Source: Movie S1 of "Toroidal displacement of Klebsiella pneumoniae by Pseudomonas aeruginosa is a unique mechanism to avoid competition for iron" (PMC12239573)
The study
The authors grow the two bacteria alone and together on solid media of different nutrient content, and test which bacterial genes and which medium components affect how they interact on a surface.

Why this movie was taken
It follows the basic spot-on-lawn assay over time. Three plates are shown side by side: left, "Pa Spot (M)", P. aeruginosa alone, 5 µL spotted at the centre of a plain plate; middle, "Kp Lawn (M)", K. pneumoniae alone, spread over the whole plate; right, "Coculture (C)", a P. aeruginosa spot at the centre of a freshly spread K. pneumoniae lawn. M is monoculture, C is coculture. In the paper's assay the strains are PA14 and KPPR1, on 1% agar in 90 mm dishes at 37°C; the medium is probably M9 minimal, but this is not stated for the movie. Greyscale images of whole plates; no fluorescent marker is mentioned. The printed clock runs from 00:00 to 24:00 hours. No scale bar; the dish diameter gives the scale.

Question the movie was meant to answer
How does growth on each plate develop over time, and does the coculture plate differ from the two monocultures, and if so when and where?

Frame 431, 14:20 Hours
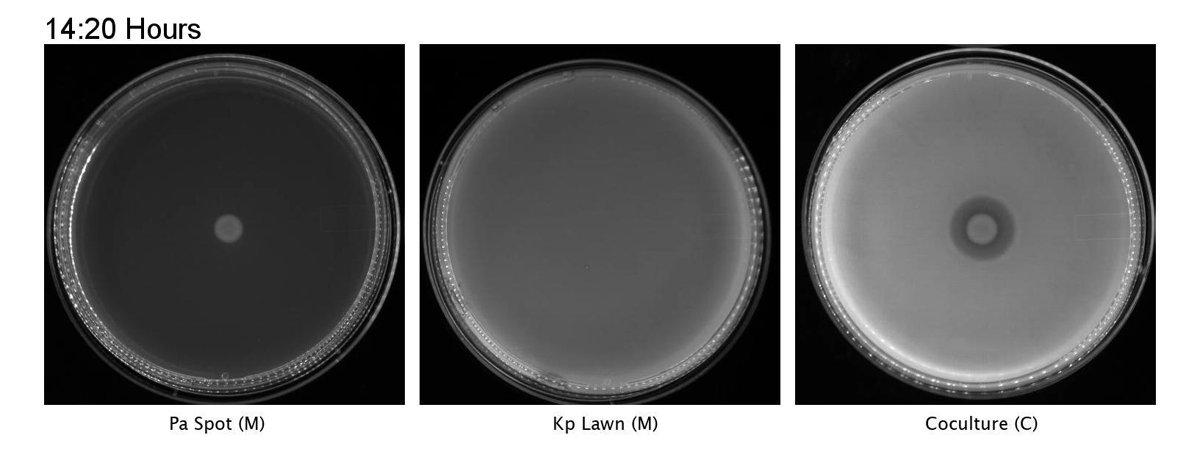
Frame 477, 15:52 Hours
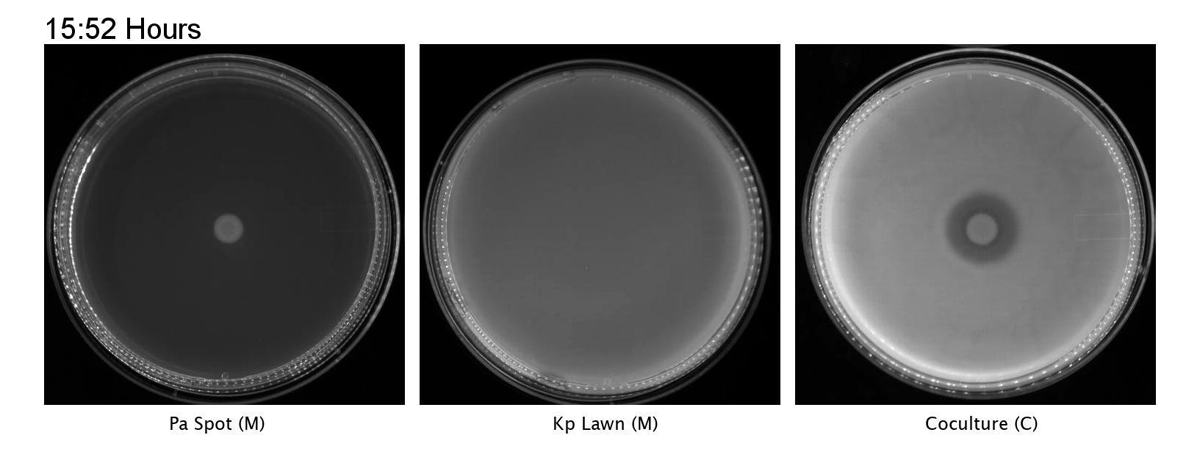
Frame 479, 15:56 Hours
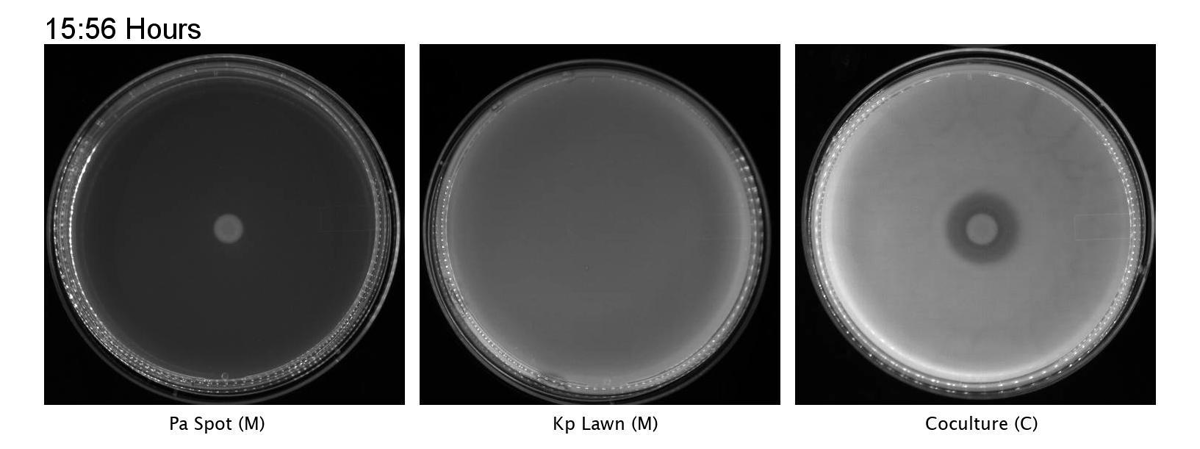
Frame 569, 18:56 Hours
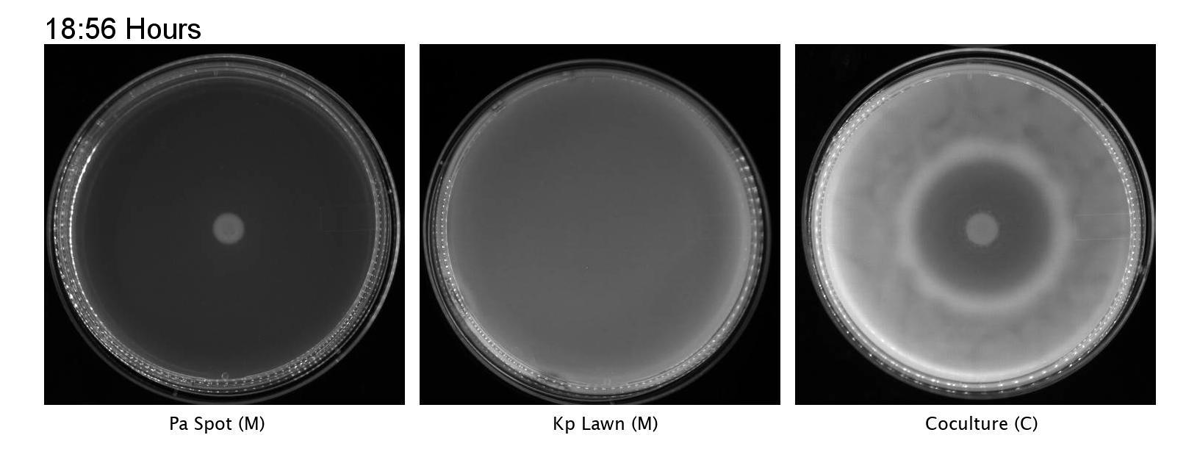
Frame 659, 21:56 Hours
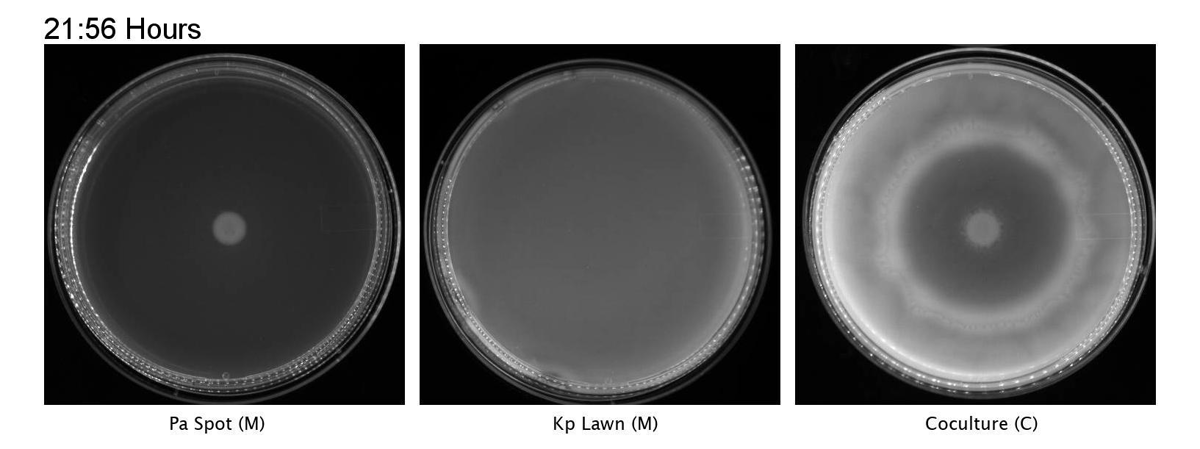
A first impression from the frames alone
A second, faster clearing wave starts beyond the existing front instead of the old front speeding up. Seen: from 13:20 to 15:52 a single sharp edge creeps out at about 0.6 mm per hour. The edge then softens. Soon after 16:00 a broad band outside it thins, and a new pale collar forms well ahead (frames 494 to 515). The front reaches 3-3.5 mm per hour and slows to about 1.5 by 18:56. Softening, then thinning at a distance, then a new collar looks like a new transport mode, not steady acceleration. Established: surfactant spreading on a thin liquid film thins the film behind and builds a thickened rim at its leading edge. Inference: the lawn surface may have become wet or mobile enough, or the rhamnolipid supply large enough, to change from slow wetting to Marangoni spreading. P. aeruginosa could also have switched on a second product. The abrupt timing in old lawn is not explained by the background.

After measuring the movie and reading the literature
Lawn clearing switches from slow to fast
On the one plate filmed, the slow clearing edge around a Pseudomonas spot loses its sharpness after about 16 hours, and a faster edge with a new ridge of piled-up Klebsiella lawn builds several millimetres farther out and takes over.

When P. aeruginosa clears a K. pneumoniae lawn in this movie, the clearing changes character at about 16 h. This is one plate, no other coculture movie exists, and the cause is untested.

From about 13.5 to 15.8 h a sharp edge creeps out at 0.67 mm/h behind a narrow bright collar. The steepest point then stays about 9 mm from the centre and softens, its slope falling from 4.54 to 1.38 grey levels per pixel by 17.4 h, while a separate steep edge appears at about 13 mm at 16.8-17.0 h. Measured as change since 14.4 h, two ridges are present together in 8 of 8 sectors, at about 10-13 and 15-16 mm. The Klebsiella-only plate is flat under the same measure. Speed kinks at 16.0 h, reaches about 3 mm/h, and falls below 2 mm/h by 19 h; the kink fits better than smooth acceleration.

Several measurements go against a clean 'second wave'. Thinning spreads continuously from the old edge in 8 of 8 sectors. Contours of equal brightness speed up but never stop, and the main brightening peak moves outward without a gap. In rate the outer ridge is mostly a shoulder, with only a quarter of a grey level as its earliest separate sign. So the ridge, not the clearing, appears ahead, and one broadening, re-steepening front remains a serious rival.

Brightness gained outside over lost inside holds at 0.49-0.51 from 16 to 18 h, though not before or after. With the paper's GFP spot and few dead cells, this favours moved lawn over killed lawn. My inference is that the second stage marks enough RhlR-controlled surfactant to make the lawn flow. rhlR mutants and iron-fed plates stop near the size of the first edge, and purified rhamnolipid thins a 16 h lawn in minutes. Against it, the spot shows no change near 16 h, rhlA mutants still clear diffusely, and one rhlR plate shows a broad clearing. Far-lawn veins begin at about 15.3 h in coculture only, so the lawn may also have changed. Marangoni flow is plausible, not shown.

The paper reports 'a wave' and end points. Nearest outside work is the surfactin-threshold expansion of B. subtilis colonies; what is left as new is the two-stage kinetics in a displaced neighbour. Mutant movies, an rhlA reporter and lawns of different age would decide.

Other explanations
(1) One front that accelerates and broadens, with the first collar eroding and the leading tail re-steepening: about 25%. For: continuous thinning onset in 8/8 sectors, continuous contours and rate peak, outer brightening mostly a shoulder in rate. Against: slope maximum fixed at 35 px while another forms at 50 px; two cumulative humps in 8/8 sectors; kink fits better than smooth acceleration.
(2) Lawn becomes wet or mobile with age and then flows under surfactant already present: about 20%, may combine with the best explanation. For: far-lawn texture (r 90-118 px) rises from 0.84-0.86 to 0.95 at 15.3 h, 1.11 at 16 h and 1.54 at 17 h, starting before the kink. Against: Kp-only lawn stays 0.36-0.45 at all ages. Younger lawns were not tested with rhamnolipid.
(3) A second surface-active or RhlR-controlled product: about 15%, overlaps with the best explanation. For: rhlA still clears diffusely, rhlB gives a smaller nested ring. Not separable here.
(4) Extra Kp growth in a ring plus lysis inside: about 5%. Against: ring moves, paper's GFP spot is carried outward, few dead cells.
(5) Imaging artefact: under 3%. Frame 477 corrected; Kp-only plate flat. The faint dip at r=46-52 before 15 h could be compression ringing.
Overlapping explanations, so the figures do not sum to 100%.

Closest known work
PMC12239573 (source, opened): same experiment and rhamnolipid-dependent push. Left as new: the speed curve, the kink at 16 h, and the handover between two edges and ridges.
PMC4616241 (nearest outside paper, opened in passages): B. subtilis colony expands slowly, surfactin rises by quorum sensing, the surface-tension barrier is breached and expansion speeds up. Same threshold idea; differs in that it is the producer's own colony, not a displaced neighbour's lawn with a second ridge.
PMC10327653 (opened in passages): optical tracking of surfactant and tendrils in P. aeruginosa swarms; discusses Marangoni and pressure-driven flow; no displaced lawn.
PMC10540860 (opened in passages): review of the same flow models; no two-front handover in the passages read.
PMC10540625 and PMC4613199: abstracts only; rhamnolipid-mediated separation from S. aureus; surfactant film flow in B. subtilis.

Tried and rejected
Lasting brightness or focus change near 16 h: only one dim frame (477). Quadratic, cubic, exponential acceleration: fit worse than a kink. Detached start of strong thinning: rejected, it is continuous. Second hump as fixed texture or off-centre averaging: not supported, 8/8 sectors and flat Kp control. A second peak in brightening rate: seen only weakly in the whole-circle mean at 15.4-15.6 h (r=61-62 px) and not in the matching sector mean. Power-law exponent: uninformative. Movie S2 radial speeds: rough only, because of shading and camera moves. Brightness balance from 20 h (ratio 0.29): the ring spreads into the reference band, so not relied on. Not done: slope maxima per sector.

